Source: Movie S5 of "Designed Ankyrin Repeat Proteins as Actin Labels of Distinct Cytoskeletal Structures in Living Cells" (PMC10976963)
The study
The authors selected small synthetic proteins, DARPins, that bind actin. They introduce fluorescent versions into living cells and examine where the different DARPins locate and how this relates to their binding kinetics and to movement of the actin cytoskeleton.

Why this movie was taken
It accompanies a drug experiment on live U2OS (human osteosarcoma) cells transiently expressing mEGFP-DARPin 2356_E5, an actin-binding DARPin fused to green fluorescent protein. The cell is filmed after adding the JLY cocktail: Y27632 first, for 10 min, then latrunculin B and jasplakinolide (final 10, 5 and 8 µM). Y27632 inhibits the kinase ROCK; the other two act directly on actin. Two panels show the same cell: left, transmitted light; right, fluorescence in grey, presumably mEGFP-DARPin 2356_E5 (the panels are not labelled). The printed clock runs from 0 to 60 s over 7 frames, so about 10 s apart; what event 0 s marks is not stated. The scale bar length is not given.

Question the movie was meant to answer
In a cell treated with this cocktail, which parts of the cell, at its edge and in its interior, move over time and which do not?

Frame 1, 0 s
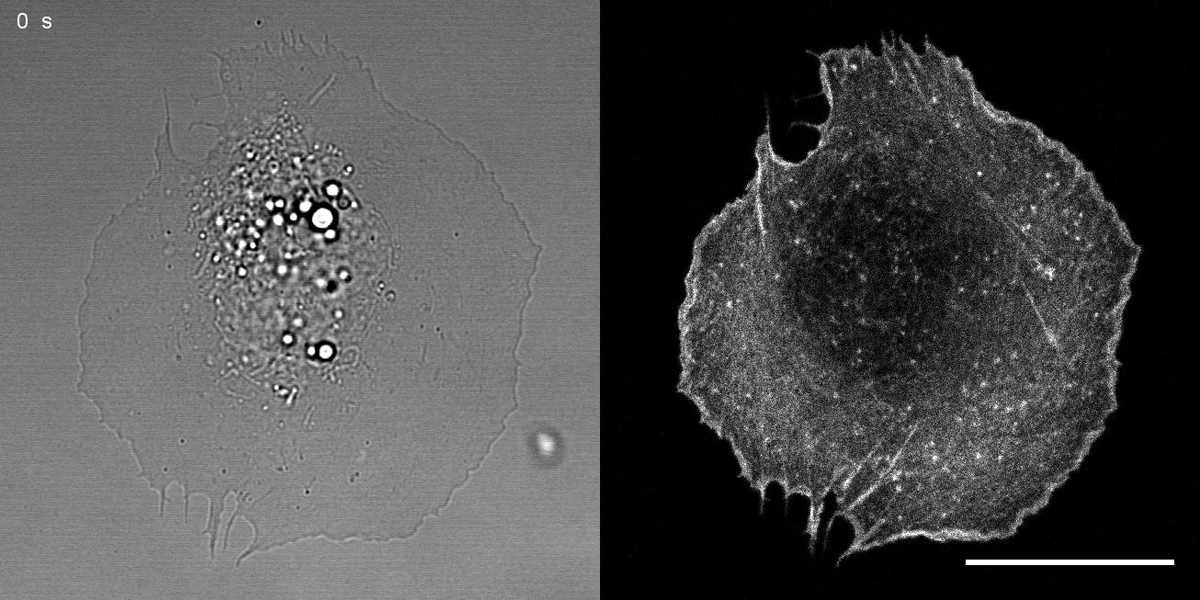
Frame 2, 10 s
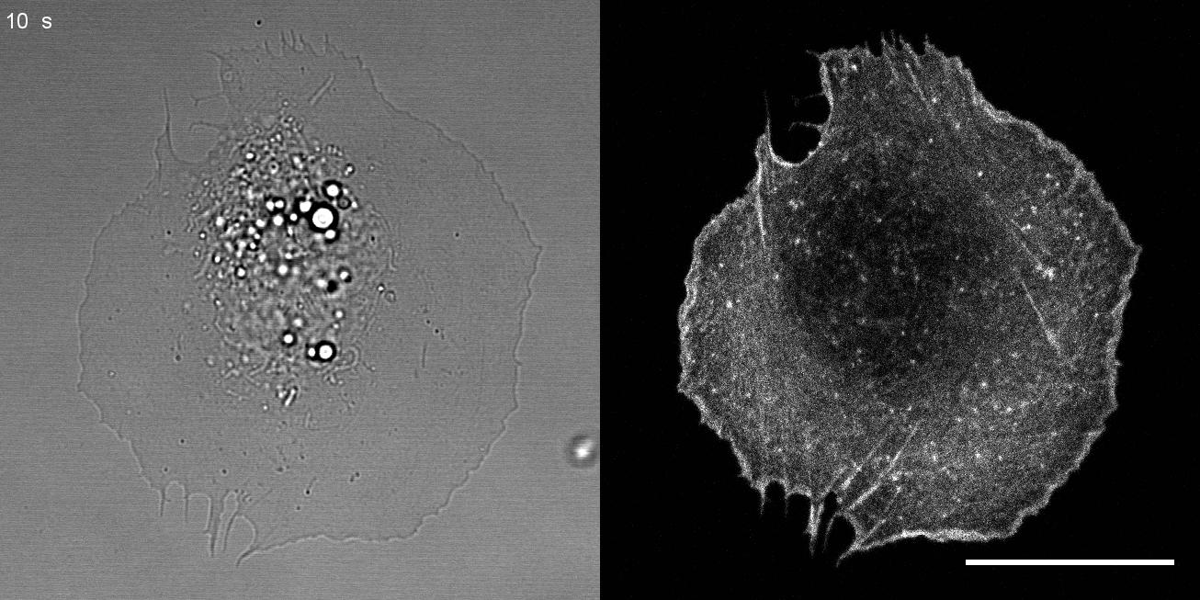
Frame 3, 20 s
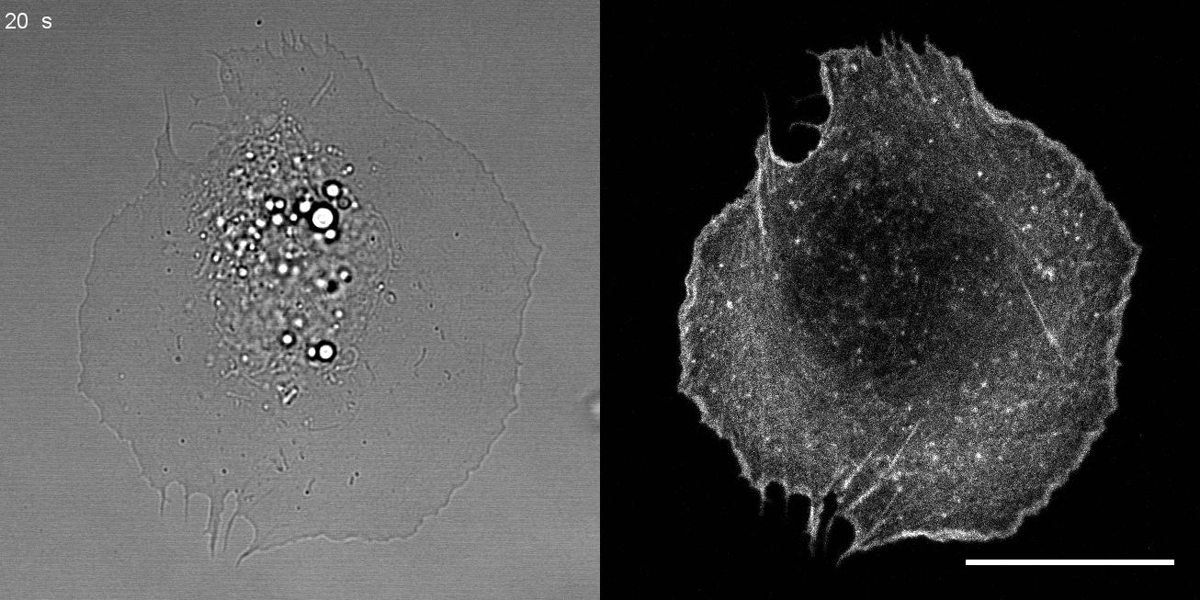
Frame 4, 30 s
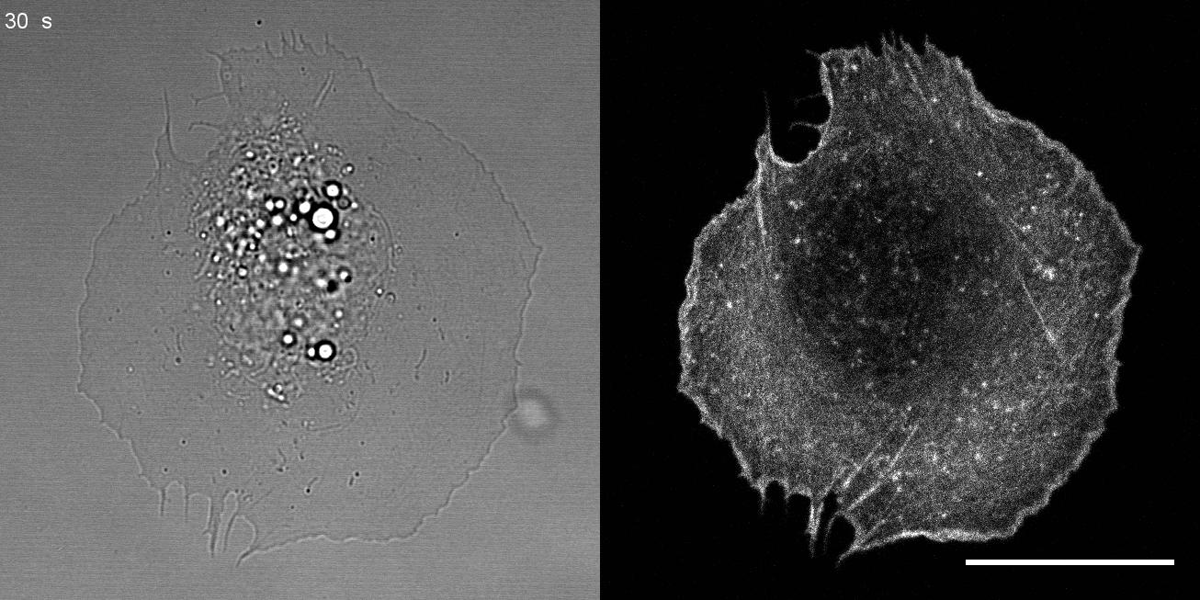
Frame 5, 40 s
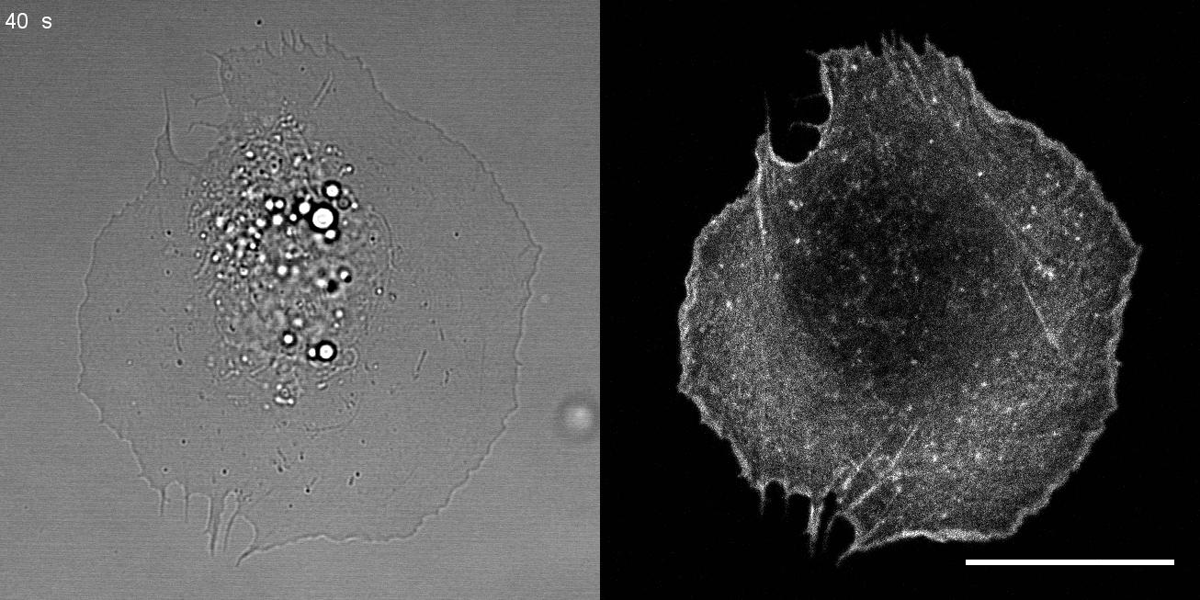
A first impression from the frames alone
A slow-type DARPin that is reported to label lamellipodia poorly outlines the arrested edge as a bright continuous rim. Frames: the rim is brighter than the cytoplasm behind it in every frame and keeps its notches. Known from the paper, as given in the notes: this DARPin labels lamellipodia poorly, and in the untreated cell its signal falls toward the edge. Inference: if edge filaments stop flowing and turning over, a slowly binding probe has time to occupy them, so rim-to-cytoplasm ratio could serve as a readout of filament age. Alternatives are jasplakinolide-driven accumulation of filament at the edge, a thicker or folded edge, substrate differences, or competition and conformation effects of jasplakinolide on the DARPin site.

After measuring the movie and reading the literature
Stopping actin makes a slow probe mark edges
In one filmed cell whose actin skeleton was frozen with drugs, a slowly exchanging actin label that normally misses the cell edge outlines most of it as a bright rim, which the source paper already reports and plots in 21 cells; in this one-minute movie the rim is slowly fading.

Actin at the edge of a spreading cell is built at the membrane and swept inward. A label that lets go slowly is swept with it and leaves the edge dim. The finding says that, in a cell whose actin is frozen by the JLY drugs, such a label (DARPin 2356_E5) instead outlines the edge.

What cannot be tested comes first. Only one drugged cell was filmed, with no before-drug frames and no actin, fast-probe or volume channel. The cause of the rim is therefore inferred.

The rim itself is real: 1 of 1 cell, 7 of 7 frames. Brightness peaks about half a micrometre inside the edge and dips at about 1.5 µm. The rim exceeds 1.2 times the zone behind it in 31-32 of 36 sectors and is weak at spiky and concave stretches, so it is nearly, not fully, continuous. Saturation and drift are negligible.

The same measurement on the same DARPin without drugs (Movie S3) finds an edge peak in 0 of 7 sampled frames, and finds one for the fast DARPin 1784_A7 (Movie S2) in 7 of 7, though weak in the later frames. Those cells sit on silicone. Figure 6 removes that doubt: it compares the same cells before and after the drugs on fibronectin, and the ratio rises across 21 paired cells, although by eye about one cell falls and some stay at or below 1.

The observation is thus the paper's own result, with the same mechanism of flow against exchange rate. The movie began 2-5 min after the drugs; with a half-time near 20 s, measured without drugs, filling should have finished.

Indeed the movie shows no filling. The rim fades about 8% in the minute; the zone 4-10 µm inside is unchanged and the deep interior falls 2.5%. Bleaching of bound probe, slight defocus (fine contrast also drops 8%) and loss of edge filaments would all do this. Jasplakinolide alone depletes edge actin in growth cones, but with myosin inhibited their edges did not retract.

Flow arrest is the best explanation (about 70%). Extra filament at the edge and a drug effect on the binding site remain possible; jasplakinolide shortens dwell of utrophin domains in vitro. The 'filament age' readout is untested, and the ratio would report flow and turnover rather than age.

Verdict: observation confirmed, explanation plausible and already published by the authors; the only remainder is an unexplained slow fading in one cell.

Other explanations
1) More filament, or a thicker/folded edge, after the drugs: about 13%. For: no actin or volume reference; new spots in the drugged cell of Fig. 6a. Against: undrugged edges already have dense actin markers (cortactin) while 2356_E5 enrichment is about 0.9; latrunculin sequesters monomer (established).
2) Jasplakinolide changes filament conformation or displaces edge proteins, changing DARPin binding: about 14%. For: jasplakinolide shortens utrophin-domain dwell times in vitro (PMC7688639); the paper grants competition and conformation could contribute. Against: SiR-actin gains lamellipodia on fixation without this cocktail, though that is a different probe and fixative.
3) Substrate or cell-to-cell difference: about 2%; Fig. 6 is paired on one substrate.
4) Display, focus or segmentation artefact for the rim itself: about 1% (unsaturated; 31-32 of 36 sectors above 1.2).
Slow fading of the rim: preferential bleaching of bound probe, slight defocus, or loss of edge filaments; cannot tell which.

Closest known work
PMC10976963 (source; opened): same observation, probe and drugs, quantified in 21 cells, same mechanism. Left over: only the slow fading of the rim in one cell, unexplained, and the untested age-readout idea.
PMC7688639 (opened, passages): actin-binding domains localise differently front to rear and jasplakinolide alters their dwell times; differs in explaining it by filament conformation, with utrophin mutants.
PMC5920084 (opened, passages): Affimer 6 (FRAP 14.7 s) misses ruffles marked by mCherry-actin; a similar slow probe, no drug arrest in the passages read.
PMC3281045 (opened, passages): jasplakinolide alone depletes leading-edge actin in growth cones, with retraction prevented by myosin II inhibition; different cell and drugs.
Source refs 19, 21, 40 (flow bias of probes) and 42 (JLY) not opened; not retrieved by checks.

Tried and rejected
Rim filling with time: looked for; the opposite found. Substrate as the explanation: rejected by the paired Fig. 6 design. Saturation, drift, repeated frames: rejected. Edge displacement as the whole cause of fading: unlikely, as per-frame masks show it too and loss reaches 2-3 µm inside. Movie S6 viewed, not measured: 2356_E5 nearly absent from the one bleb that Lifeact labels. Movie S4 opened, not measured. A check failed on scale-bar detection and was redone as a check. Weak point of the control: in Movie S2 the peak exceeds the 3-6 µm level in 6 of 7 sampled frames at threshold 0.25 and 5 of 7 at 0.35 (the lowest is 0.87), because the mask area varies; a local peak above the 1-3 µm trough is present in 7 of 7 at both. Movie S2/S3 values are summed colour-table values, so they serve for presence or absence only.

